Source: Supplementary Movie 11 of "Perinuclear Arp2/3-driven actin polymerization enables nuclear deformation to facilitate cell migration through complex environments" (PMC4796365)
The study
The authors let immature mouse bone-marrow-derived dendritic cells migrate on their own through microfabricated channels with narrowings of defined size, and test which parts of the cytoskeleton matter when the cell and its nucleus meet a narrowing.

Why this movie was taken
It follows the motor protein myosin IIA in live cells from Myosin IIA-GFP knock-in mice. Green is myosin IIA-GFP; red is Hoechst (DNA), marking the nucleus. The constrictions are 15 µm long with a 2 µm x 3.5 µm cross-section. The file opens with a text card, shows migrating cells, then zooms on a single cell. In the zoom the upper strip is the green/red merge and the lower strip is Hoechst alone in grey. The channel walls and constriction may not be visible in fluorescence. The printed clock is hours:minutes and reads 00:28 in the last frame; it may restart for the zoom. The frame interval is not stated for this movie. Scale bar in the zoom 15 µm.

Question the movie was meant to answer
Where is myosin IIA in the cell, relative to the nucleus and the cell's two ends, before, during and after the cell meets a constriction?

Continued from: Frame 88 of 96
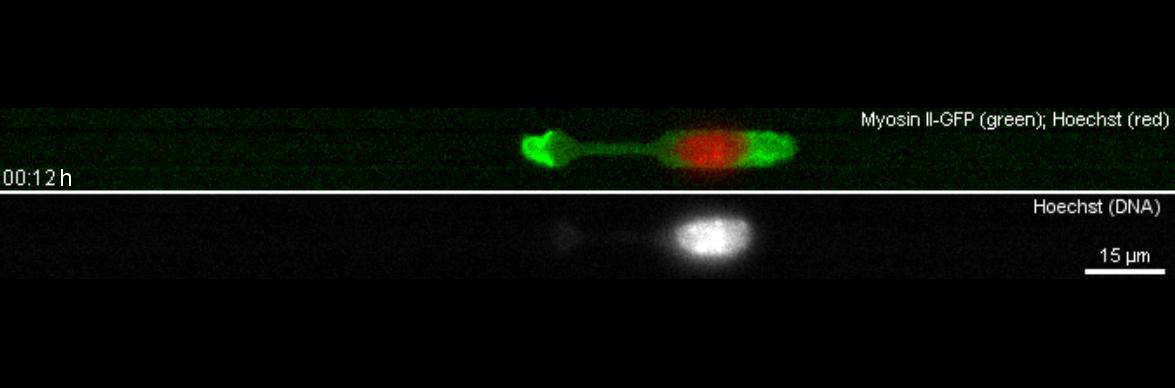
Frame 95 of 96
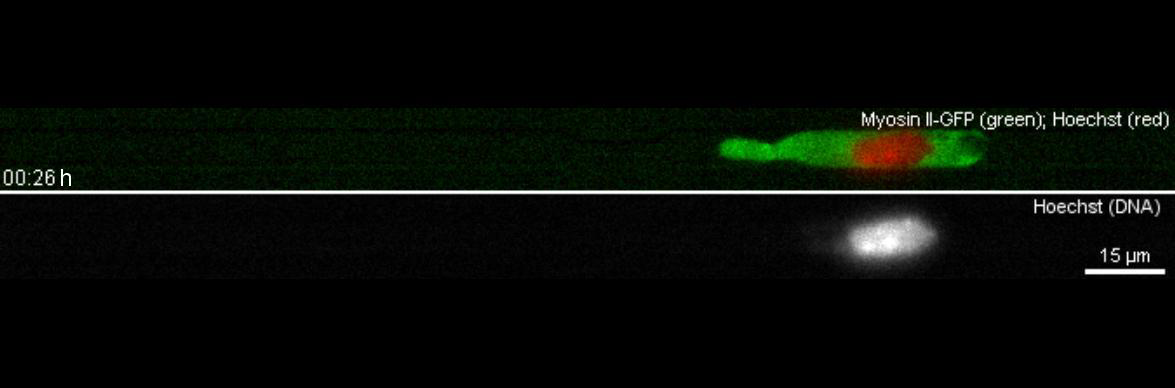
Once its nucleus is through, this cell is held up by its rear. From 00:12 to 00:22 the nucleus creeps only about 3 µm while the myosin IIA-rich knob stays behind the constriction, joined by a roughly 16 µm tether. The knob slowly shrinks, and the faint Hoechst-positive body left behind by the nucleus now thins and moves from the rear along the tether at about 2 µm/min, rejoining the nucleus's trailing side by 00:22. Rear contents are therefore passing forward, as expected if cortical contraction is emptying the tail.

By 00:24 the rear is a thin strand within the constriction; by 00:26 the whole cell is clear and has advanced about 24 µm in two minutes at nearly constant length.

During the hold the front pool brightens until it roughly matches the rear, then dims on release as myosin spreads more evenly behind the nucleus. Earlier work links front enrichment of myosin IIA in immature dendritic cells to slow movement [PMC4491822], which fits the hold, although here the tethered tail could slow the cell by itself. The fast step to 00:26 is made without a sharp rear cap, but one interval cannot show that persistent running would be. Across both zooms, rear myosin fits tail retraction at least as well as nuclear pushing.

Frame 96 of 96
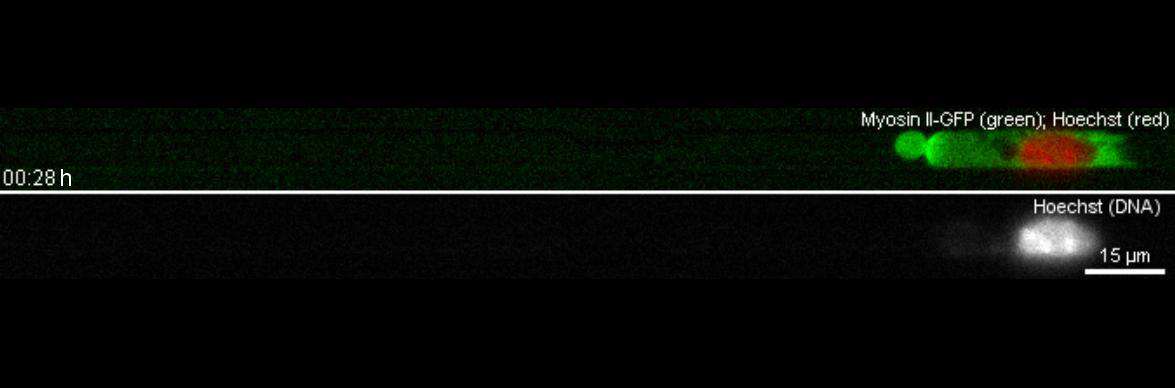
The freed cell rebuilds a sharp myosin IIA cap at its rear while running faster, at about 15 µm/min for the nucleus. The rear advances about 33 µm and the front about 28 µm, so the cell shortens from roughly 50 to 45 µm, as expected if the tail is contracting. The narrow tail has become a round knob, about 6 µm across, joined by a tight neck to the bright cap. As in the first zoomed cell, this forms in open channel, so it probably reflects local cortical contraction at the uropod. The even distribution at 00:26 was therefore transient.

The nucleus is a compact oval about 15 µm long, with a dimmer myosin pool ahead and no continuous band around it. Faint Hoechst signal again trails the nucleus, as it did before the constriction, so this material stayed with the cell throughout. Overall, myosin IIA is usually rear-weighted before, during and after constrictions, with a variable front pool. That pattern fits pushing and tail retraction, but only perturbing myosin could show which one passage requires.

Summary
Immature dendritic cells crawl along channels with a contractile rear and an extending front, and the nucleus must deform to follow the front through each gap. In the survey (00:00–01:12), the cells thread their fronts through, draw their nuclei into strands that round up beyond, and bring myosin IIA-rich rears through last. Crossing times vary between cells and for the same cell at successive gaps. One cell reverses around 00:52–00:56.

The two zooms show survey cells again (the leads in the third and fourth channels), so they add detail rather than new cells. In the first, the nucleus waits at the entrance from about 00:10 to 00:14, is a strand by 00:16 and recoils by 00:20; the rear releases by 00:24. In the second, the nucleus is a strand by 00:08 and through by 00:10, but the rear holds the cell until about 00:24. Both then run at roughly 12–15 µm/min.

Rear actomyosin probably retracts the tail and may help push the nucleus. The stall behind an already strong rear pool suggests that something else also sets entry time. Perinuclear actin is a candidate: it is unlabelled here, but in the same study's LifeAct movie actin is strong along the nuclear strand. A later paper reports that immature cells pass constrictions independently of contractility but need Arp2/3, while mature cells need myosin II in small gaps [PMC6474329].

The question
The movie answers where myosin IIA is clearly, but what it does only partly. Before the constriction, it is usually strongest at the rear, with a dimmer, variable front pool (frames 11, 58, 82). As the nucleus narrows, the rear compacts and brightens with little change in total myosin, while signal inside the gap falls about six- to sevenfold compared with the nucleus-free thread (frames 66, 86). A myosin sheath is therefore unlikely, though a very thin layer could be missed. Afterward myosin concentrates in the lagging rear, and both zoomed cells run freely with a rear cap again (frames 71, 96). Exceptions include a front-bright cell at 00:36 (frame 29) and two-ended myosin during hesitation (frames 35–37, 88–93). A rear-weighted pattern does not ensure speed: the fifth cell crawls at 2–3 µm/min late in the survey. Location cannot show force.

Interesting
First, one cell turned back after its nucleus had crossed. Its leading-end myosin brightened by about half between 00:40 and 00:48, before it turned, with the other cell in the channel still more than 60 µm away at 00:52 (frames 31–39). Competing ends may determine direction. The order is fairly certain, the cause unknown; local optogenetic RhoA activation at one end could test it.

Second, a faint Hoechst-positive body travels behind the nucleus in the second zoom, is left in the rear when the nucleus passes, and moves up the tether to rejoin it by 00:22 (frames 83–93). It precedes the squeeze, so a fragment torn off in this gap is unlikely. It could be ingested DNA, dye in vesicles or an earlier nuclear fragment; I am unsure. Histone, lamin and lysosome markers could distinguish these.

Third, the tail can delay a cell longer than its nucleus: the second zoom's rear lagged about 14 minutes after nuclear passage. The delay is clear; adhesion or slow emptying through the gap could explain it. Acute myosin inhibition after nuclear passage, or lower-adhesion channel coatings, would test this.

